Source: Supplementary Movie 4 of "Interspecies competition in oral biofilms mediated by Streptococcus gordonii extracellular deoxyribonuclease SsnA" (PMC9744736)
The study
The authors study extracellular DNase enzymes in oral biofilms, mainly SsnA of Streptococcus gordonii, and test how DNases, sugar and pH bear on biofilms of Streptococcus mutans and of mixed oral bacteria.

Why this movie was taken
It tests a comparison enzyme, NucB from Bacillus licheniformis, with sucrose. Mixed-species biofilms seeded from human saliva grow in a dual-inlet BioFlux microfluidic channel under flowing cell-free saliva with sucrose (0.3% in the figure legend, 2% in the Methods). The frames do not mention sucrose; that comes from the movie number. Left: phase contrast. Right: Yoyo-1 stain for extracellular DNA (green, labelled DNA). The dashed line divides the channel: the label puts NucB in the upper half and control in the lower (the legend says NucB was in the lower half; follow the labels). The red arrow is unexplained, probably flow direction. One image every 10 min; printed clock, apparently h:min, 00:00 to 17:10 in the usable frames. Scale bar 50 µm.

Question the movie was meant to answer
In saliva with sucrose, how do biofilm and extracellular DNA change over time in each half of the channel?

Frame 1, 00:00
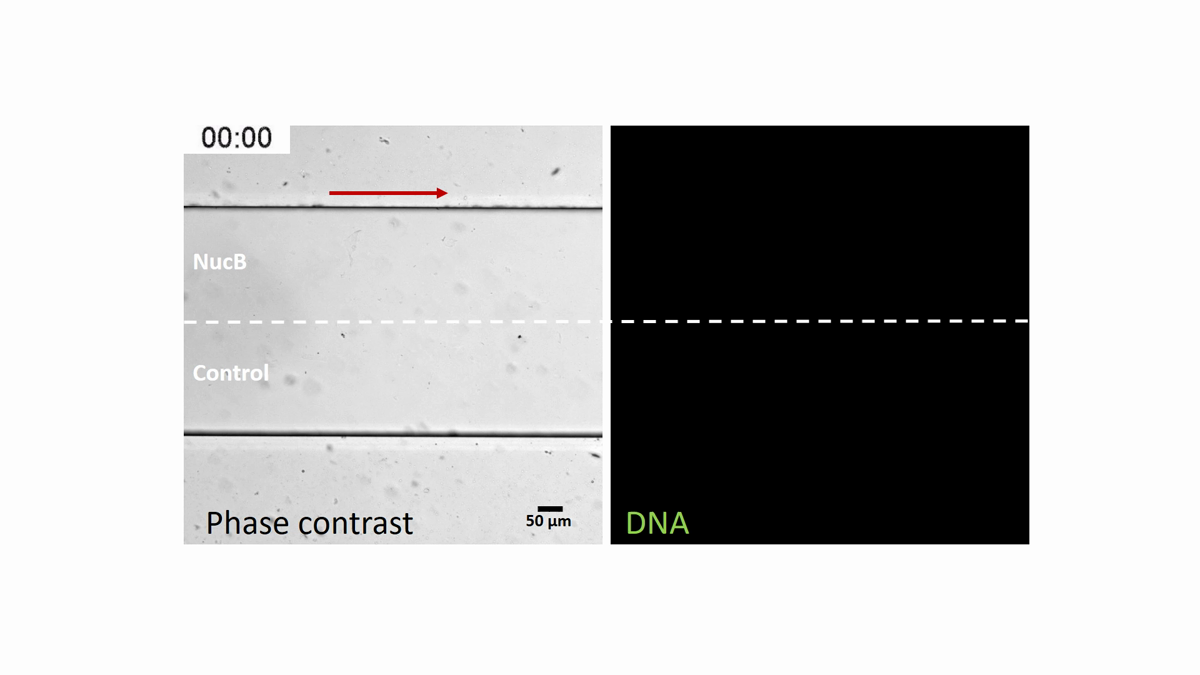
The system is an oral biofilm community about to build itself from human saliva. In such communities, early colonisers, largely streptococci, bind salivary proteins coating a surface, divide into microcolonies and surround themselves with matrix. Part of that matrix is extracellular DNA, released by lysis or active export, which can tether cells to the surface and to each other. Sucrose adds a second scaffold: streptococcal glucosyltransferases turn it into sticky glucans, while fermentation produces acid. NucB, a small secreted endonuclease, cuts DNA, so the experiment asks whether the community still builds up when its DNA is attacked but glucan is available. Acid might also weaken the enzyme. Laminar flow should keep the NucB and control streams side by side, with only diffusion blurring their border, so both halves share one inoculum and channel.

At 00:00 the community has barely begun. Both halves are almost bare in phase contrast, and the scattered specks also occur outside the channel walls, so most are probably not biofilm; single attached cells would be hard to resolve at this scale. Yoyo-1, which largely stays out of intact cells, reports no detectable extracellular DNA in either half. The two sides therefore start alike, and no enzyme effect can be read yet.

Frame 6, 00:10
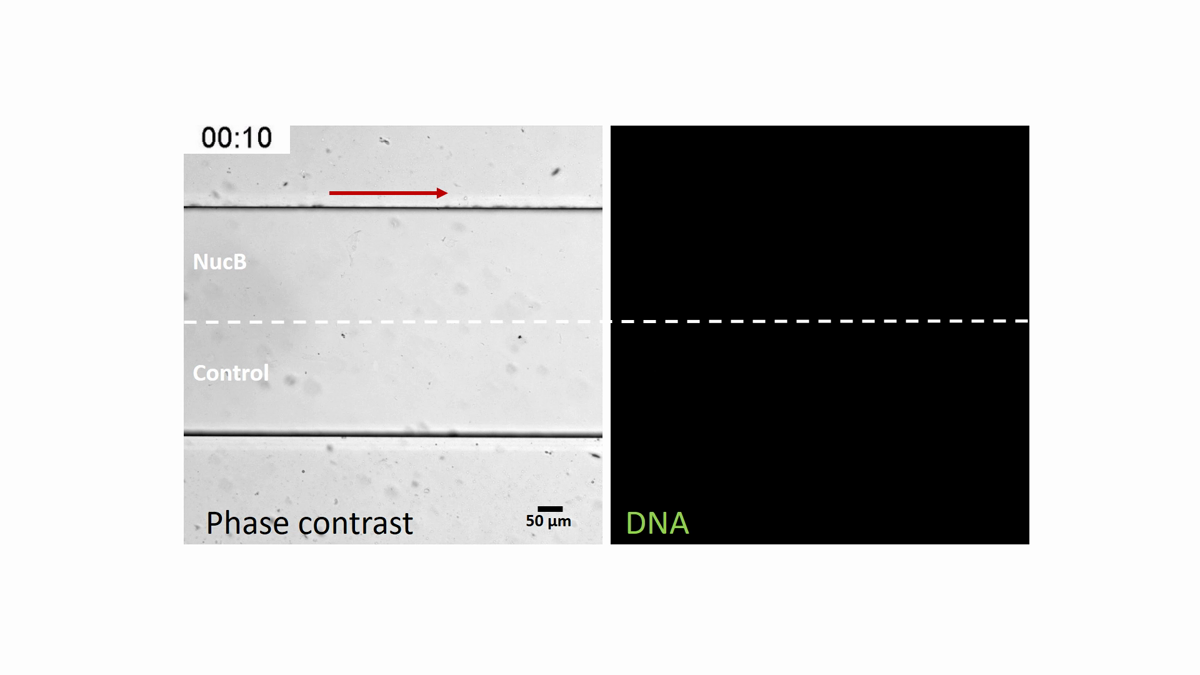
The community has not visibly changed in these ten minutes: neither the NucB half nor the control half gains resolvable microcolonies, and Yoyo-1 still reports no extracellular DNA on either side. That fits the pace of the organisms. Oral streptococci in rich medium typically need half an hour or more to double, and probably longer in saliva, so ten minutes allows less than one division, and any single cells that attached would remain too small to stand out here.

The specks inside the channel hold their positions, as do those outside the walls, which supports the earlier reading that most are not growing biofilm. The absent DNA signal probably means that too few cells have yet lysed or exported DNA to build a stainable matrix. With so little substrate for NucB to cut, the matching darkness of the two halves says nothing yet about the enzyme.

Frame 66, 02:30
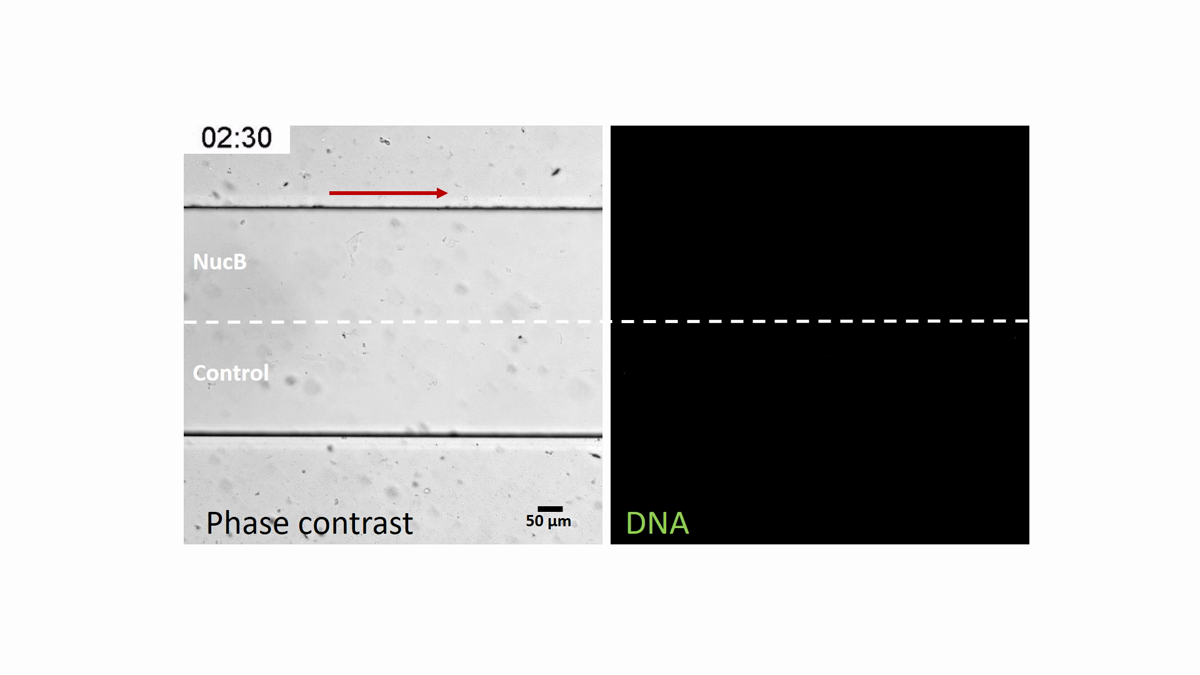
The community has moved from attachment to its first divisions, and the founders of later colonies can already be picked out in the control half. Just below the midline, an original speck gains a short chain, and about 40 µm downstream a pair of small dark bodies, absent at 00:30 and visible by 01:00, has darkened. Those cells probably settled from the flow or the inoculum after recording began. Deeper in the control half, one upstream speck and one farther downstream have each become a few linked dots, as expected of streptococci that divide without separating.

In the NucB half, a faint ragged outline becomes easier to see; it could be a shed salivary epithelial cell carrying bacteria, though slight focus change could also sharpen it. Only a few tiny specks near the border look slightly darker, and none forms a clear chain. Founders are thus few and already uneven before DNA could matter much: Yoyo-1 shows at most a few pinpricks, all in the control half. This early imbalance could reflect NucB hindering DNA-assisted attachment, or simply chance seeding.

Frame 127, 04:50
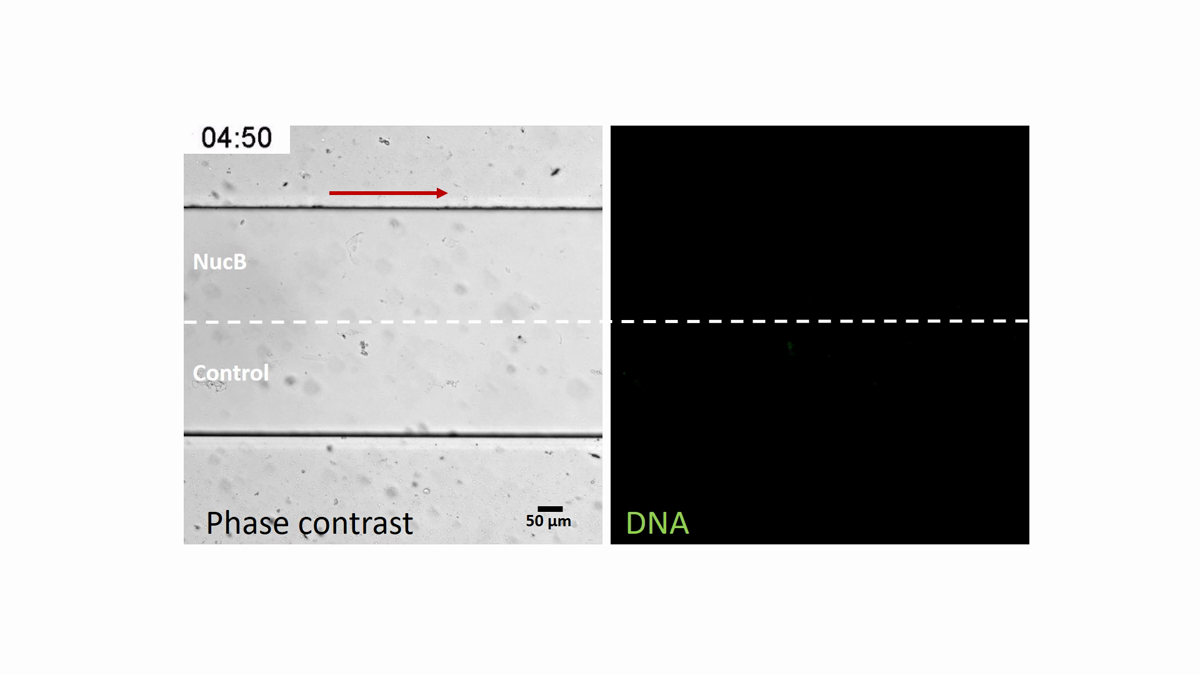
The control community is now building microcolonies. The midline clump, grown from cells settled just downstream of the original speck, thickens steadily in place, and the upstream founder becomes a looped granular patch. Growth at fixed sites favours attached cells dividing and holding on to their daughters, though passing cells may also be captured. The farther patch behaves differently: it draws out downstream into a chain with a small granular head, still joined by a thin strand to its founding site, so flow is already pulling on loosely attached growth. Sucrose-derived glucans could supply glue, but nothing here stains them.

Extracellular DNA follows biomass: Yoyo-1 becomes faintly detectable at the midline clump around 04:00, after it has begun to thicken, and by 04:50 weak traces coincide with other control patches. The DNA probably comes from lysis or export within the colonies, although Yoyo-1 also enters dead cells.

The NucB half shows little new biomass and no DNA beyond pinpricks near the border. This is the direction expected of the enzyme, but with so few founders, uneven seeding could explain it equally well.

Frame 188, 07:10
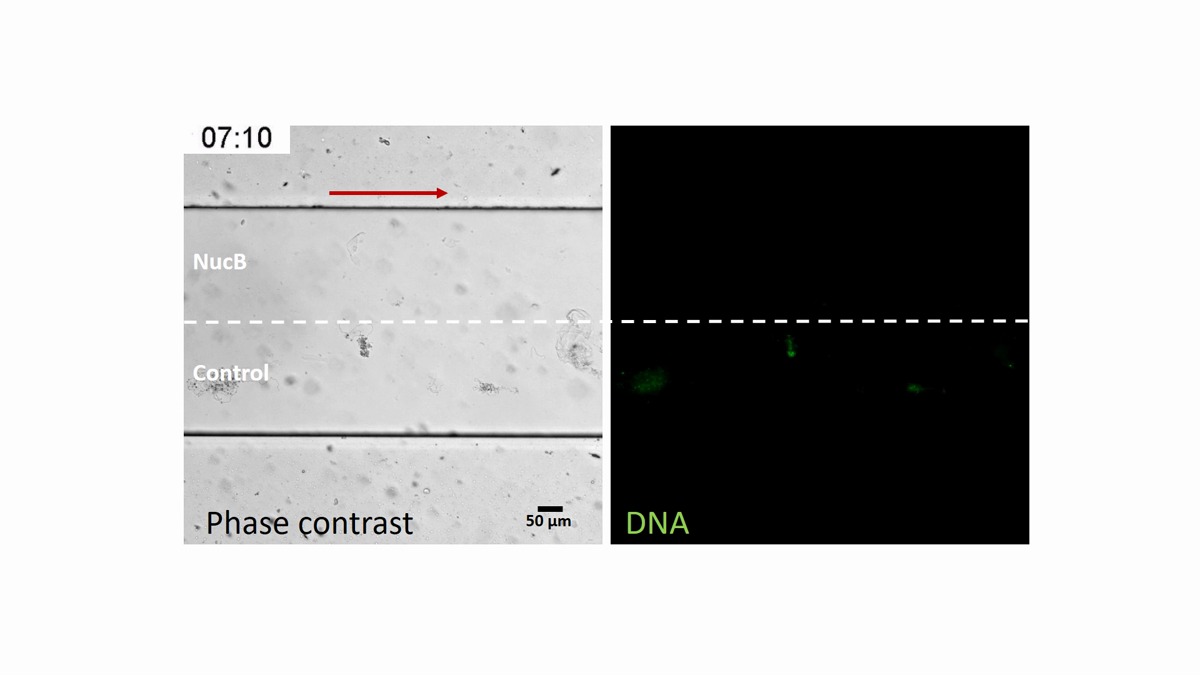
The control community has moved from scattered founders to expanding colonies that accumulate DNA, while flow begins to rearrange it. The midline clump and the upstream colony thicken in place. The third colony creeps downstream while a thin strand holds it to its founding site; between 05:50 and 06:00 the strand parts and the colony slips about 30 µm, then re-attaches. Yoyo-1 brightens over all three, most steeply after about 06:00, so lysis or export probably outpaces loss to flow, though stained dead cells may contribute.

In that same ten-minute step, a looped tangle well over 100 µm wide appears downstream, spanning the midline. Division could not build it so fast, so it probably drifted in and snagged, as a detached chain mass or a mucin or glucan film. Its arrival may have broken the strand, but the contact is not seen. By 07:10 it has been pushed downstream and packed more densely, with only faint Yoyo-1. It therefore says little about how DNA tracks locally grown biomass.

Near the border in the NucB half, one tiny granular patch gains a barely detectable DNA speck; deeper there, neither colonies nor DNA appear. The contrast now spans several control colonies, but uneven seeding remains possible.

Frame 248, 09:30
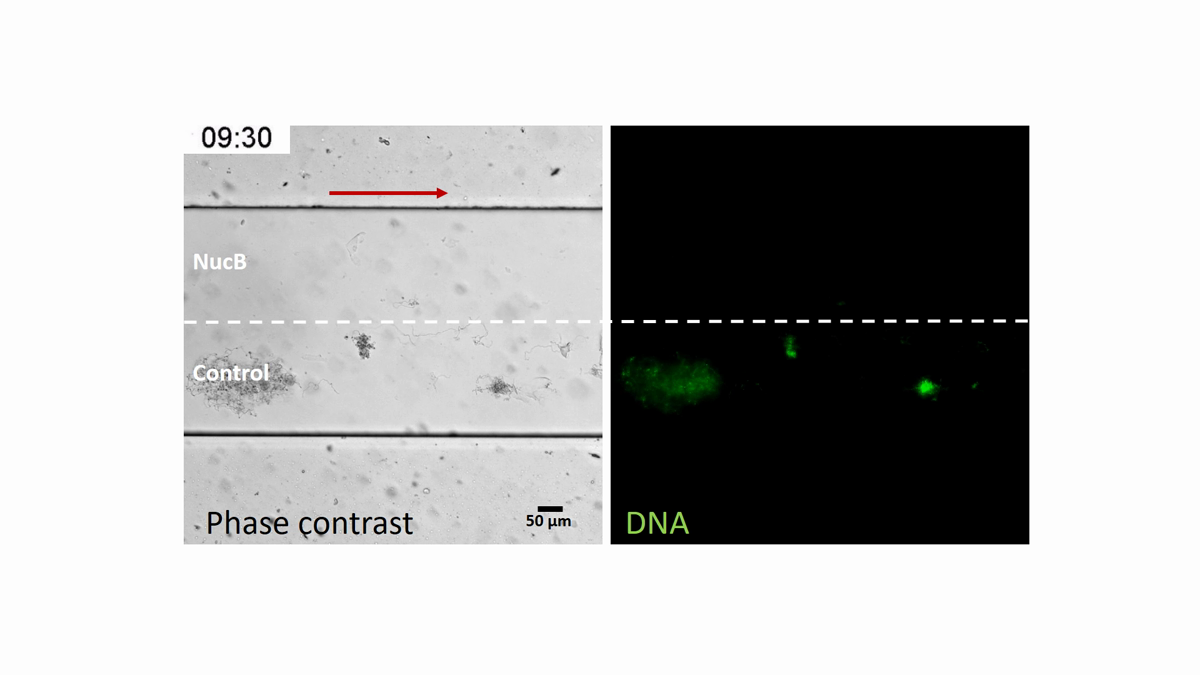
The control community is expanding in place while flow removes captured material. The upstream colony spreads along the flow axis to about 200 µm, and its summed Yoyo-1 signal rises roughly eightfold since 07:10, so DNA is released and retained as cells multiply. The compact downstream colony stays much smaller but gains DNA by a similar factor. Its core brightens throughout and reaches the top of the display range by about 09:20, so later brightening there would be hidden. The midline clump thickens and its DNA only about doubles. Less lysis, a different mix of species, or NucB diffusing across the border could explain that slower rise.

The DNA-poor looped tangle slides downstream from 07:10 and has left the field by 07:50, leaving only fine strands that later lengthen nearby. Since it had arrived ready-formed, weak anchorage and high drag are enough to explain its loss; scant DNA need not be the cause.

The small granular patch on the NucB side near the midline enlarges, drifts slightly downstream and gains a stronger DNA speck, so growth there is not abolished. Deeper in that half, colonies and DNA remain undetectable.

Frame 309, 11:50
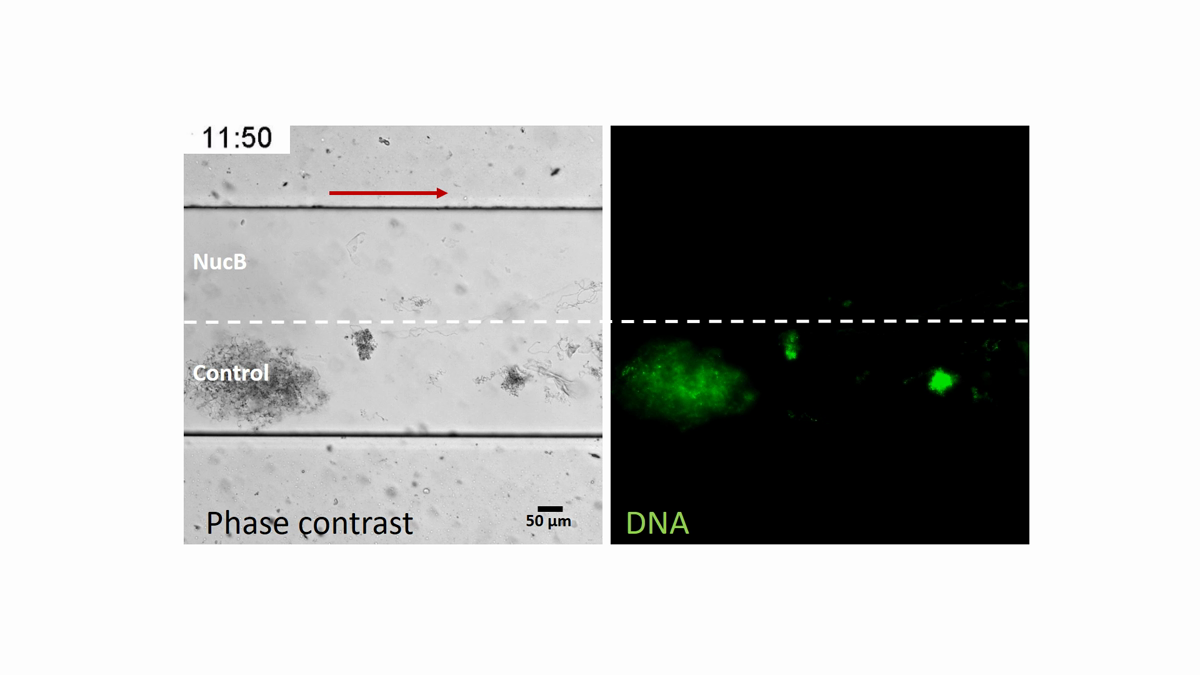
The control community keeps growing and adding extracellular DNA, and its colonies respond to flow differently. The upstream colony thickens and extends about 70 µm downstream, with Yoyo-1 brightening and spreading alongside it. Cell division, shear-driven spreading and retained DNA probably all contribute. The compact, DNA-rich colony shifts roughly 30 µm downstream and slightly toward the midline, more than half of it in one step between 10:00 and 10:10. A folded, DNA-poor film has appeared beside it at 10:00, probably drifting material that caught there and added drag. The colony's upstream strands stay fixed at their far end and are pulled out into a thin, straight tether, which keeps hold as the body enlarges again. Its matrix therefore stretches without breaking; DNA and glucan could both supply that cohesion.

Farther downstream, filaments and films form a loose network with only faint DNA, some of it reaching up to about 80 µm into the NucB half by 11:50. They could be growing there, trailing from upstream anchors or caught from the flow. The small NucB-side patch persists with a slowly strengthening DNA signal, so DNA is not absent near the border, where enzyme may be diluted. Deeper in that half there is still no obvious colony, though sparse seeding remains possible.

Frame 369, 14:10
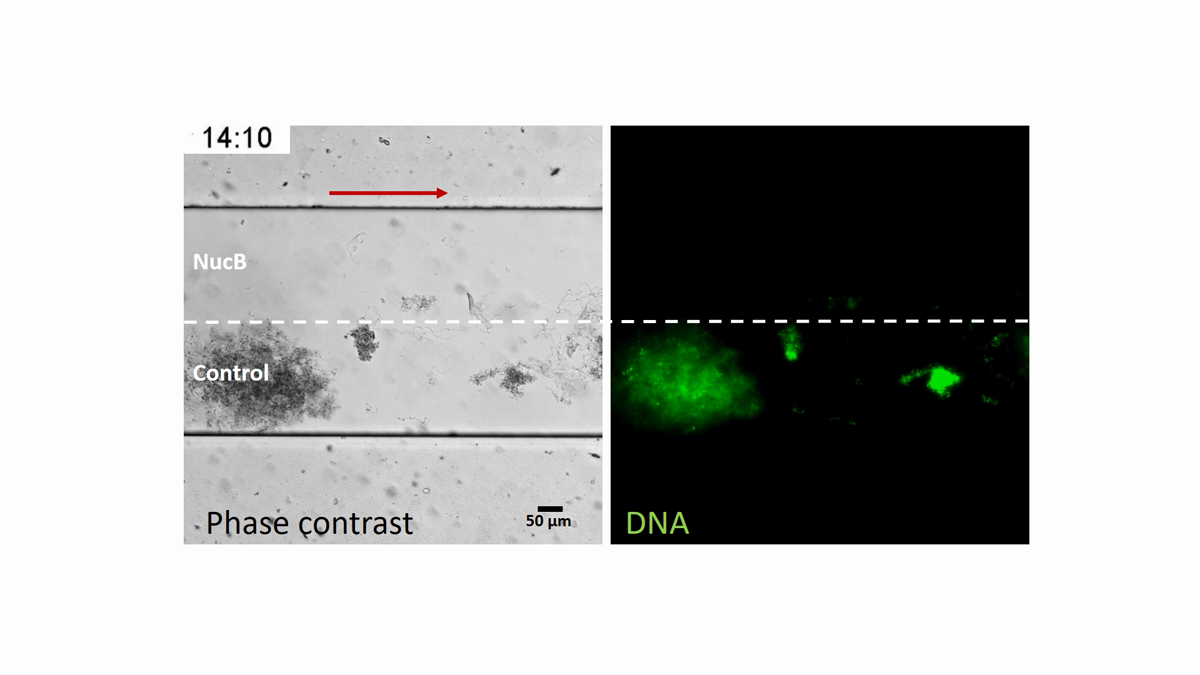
The largest control colony now grows mainly across the channel: its front advances less than 20 µm downstream, but its mass darkens and widens by roughly 30 µm until it reaches the midline. Yoyo-1 spreads into this new margin, so DNA release and retention keep up with expansion. Stopping at the border would fit NucB limiting DNA-supported growth, but the colony has only just arrived there.

The compact, DNA-rich colony holds its place, while the thin tether drawn out upstream around 10:10 fills into a knobbly arm about 60 µm long that becomes continuously Yoyo-1 positive. Its far end hardly moves, so cells probably divide along the tether and release DNA there, with some capture possible.

The border patch on the NucB side thickens and its DNA signal roughly triples, so enzyme there slows accumulation at most. Beside it, a pale mesh absent at 12:40 is present at 12:50, too fast for growth and probably film or filaments snagged from the flow. By 14:10 it has slipped downstream and folded into a dark crease with almost no DNA, presumably through shear. Deeper in the NucB half, still no colony or DNA appears.

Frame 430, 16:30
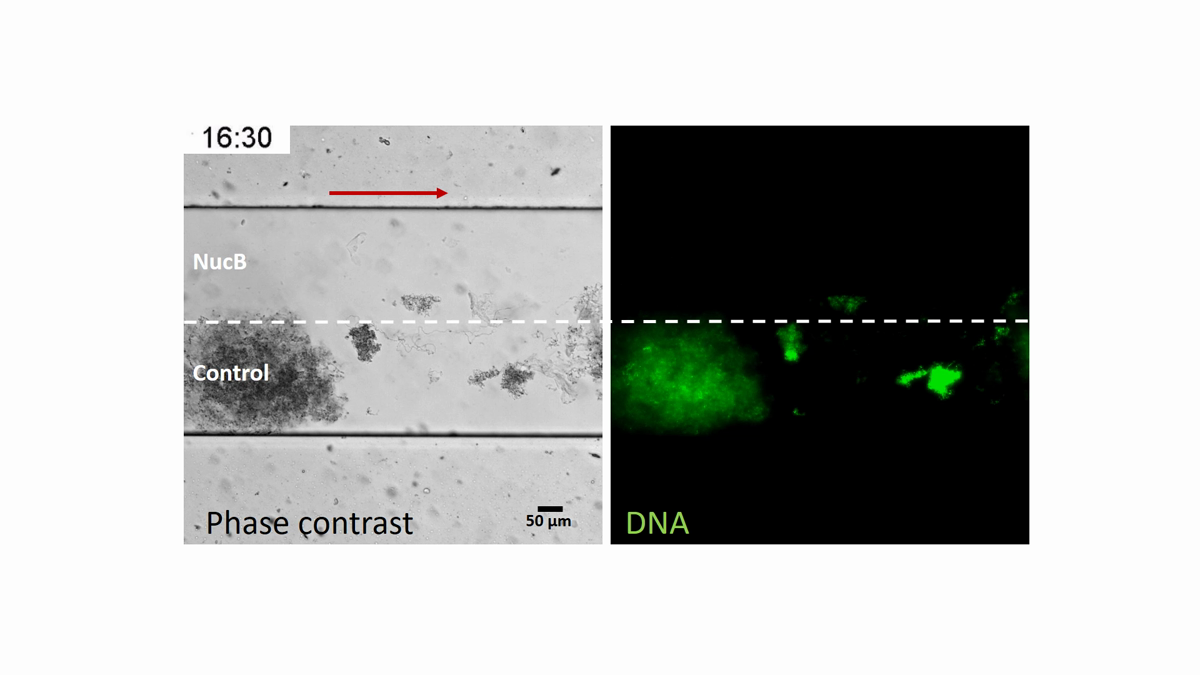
The largest control colony now nearly spans its half of the channel and grows just past the border. It darkens and advances about 20 µm downstream, and from roughly 15:10 a thin fringe pushes slightly into the NucB side, with faint Yoyo-1 reaching it by 16:30. The border is therefore not a firm stop. Enzyme may be dilute there, glucan may hold these cells, or the bulky colony may deflect the control stream sideways.

The compact colony's arm thickens into a DNA-bright bar without shortening, probably as cells multiply along it. The NucB-side border patch also fills in: its separate specks merge and its DNA signal rises about fourfold, the strongest sign yet that the enzyme does not abolish DNA-containing growth near the border. Farther downstream, the loose network thickens on the control side, and its loops on the NucB side mat together and gain DNA.

The snagged DNA-poor fold thins and partly opens but keeps its place, so its lack of visible DNA has not cost it attachment. Accumulation on the NucB side stays within roughly 80 µm of the border; deeper there neither colonies nor DNA appear, which fits NucB suppression but does not exclude sparse seeding.

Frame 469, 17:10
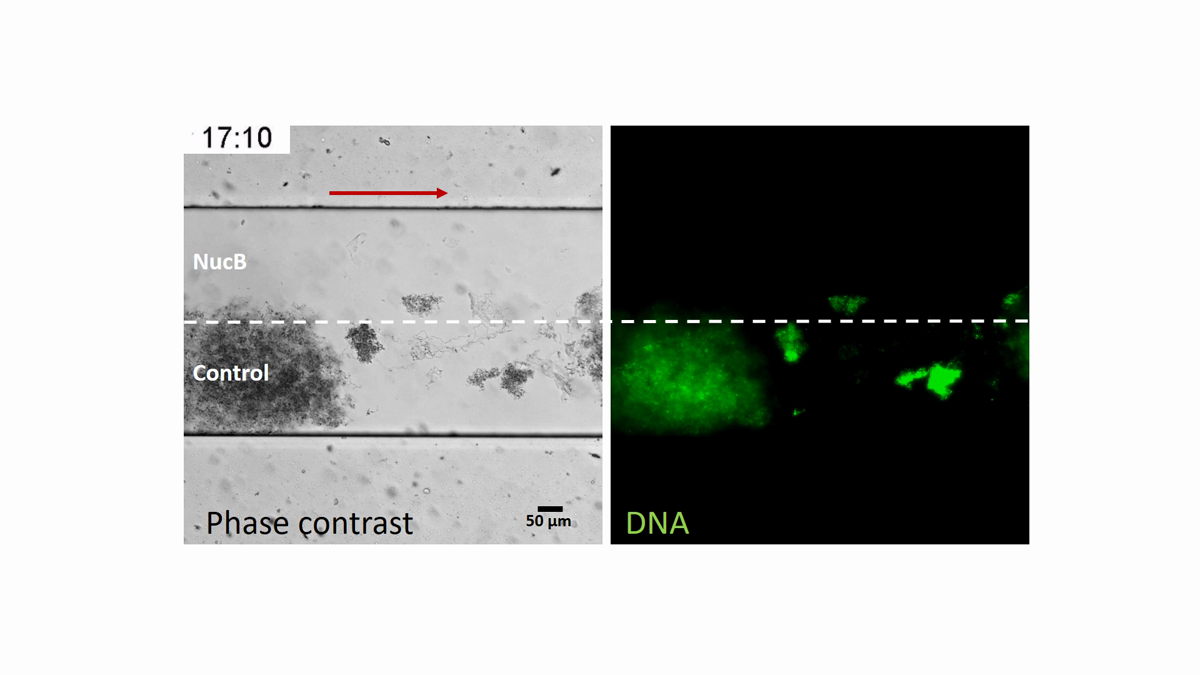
The control community is still growing at the end of the record. The printed clock sticks at 17:10 while five further images arrive, so at one image every ten minutes the last is nearer 18:00 and these changes span about 90 minutes. The largest colony advances only about 12 µm downstream, while its fringe pushes roughly 25 µm farther across the border. Yoyo-1 is much weaker in that fringe than in the colony body, but the growth there is also thin: where its phase density matches that of the colony's downstream edge, its DNA signal is similar. Thin biomass therefore explains most of the dimness, without special DNA loss to NucB.

Behind the midline clump, fine strands lengthen and tangle downstream with barely detectable DNA, probably streptococcal chains growing or being caught. Farther downstream, the mat on the NucB side enlarges and its DNA signal about doubles, through growth, shear bunching or both. The border patch also gains DNA.

Biomass and extracellular DNA dominate the control half, while the NucB half has them only near the border, with roughly 5% of the summed Yoyo-1 signal. That fits NucB limiting accumulation despite sucrose, but one unevenly seeded channel cannot prove it, and the legend's opposite placement of NucB would reverse the reading.

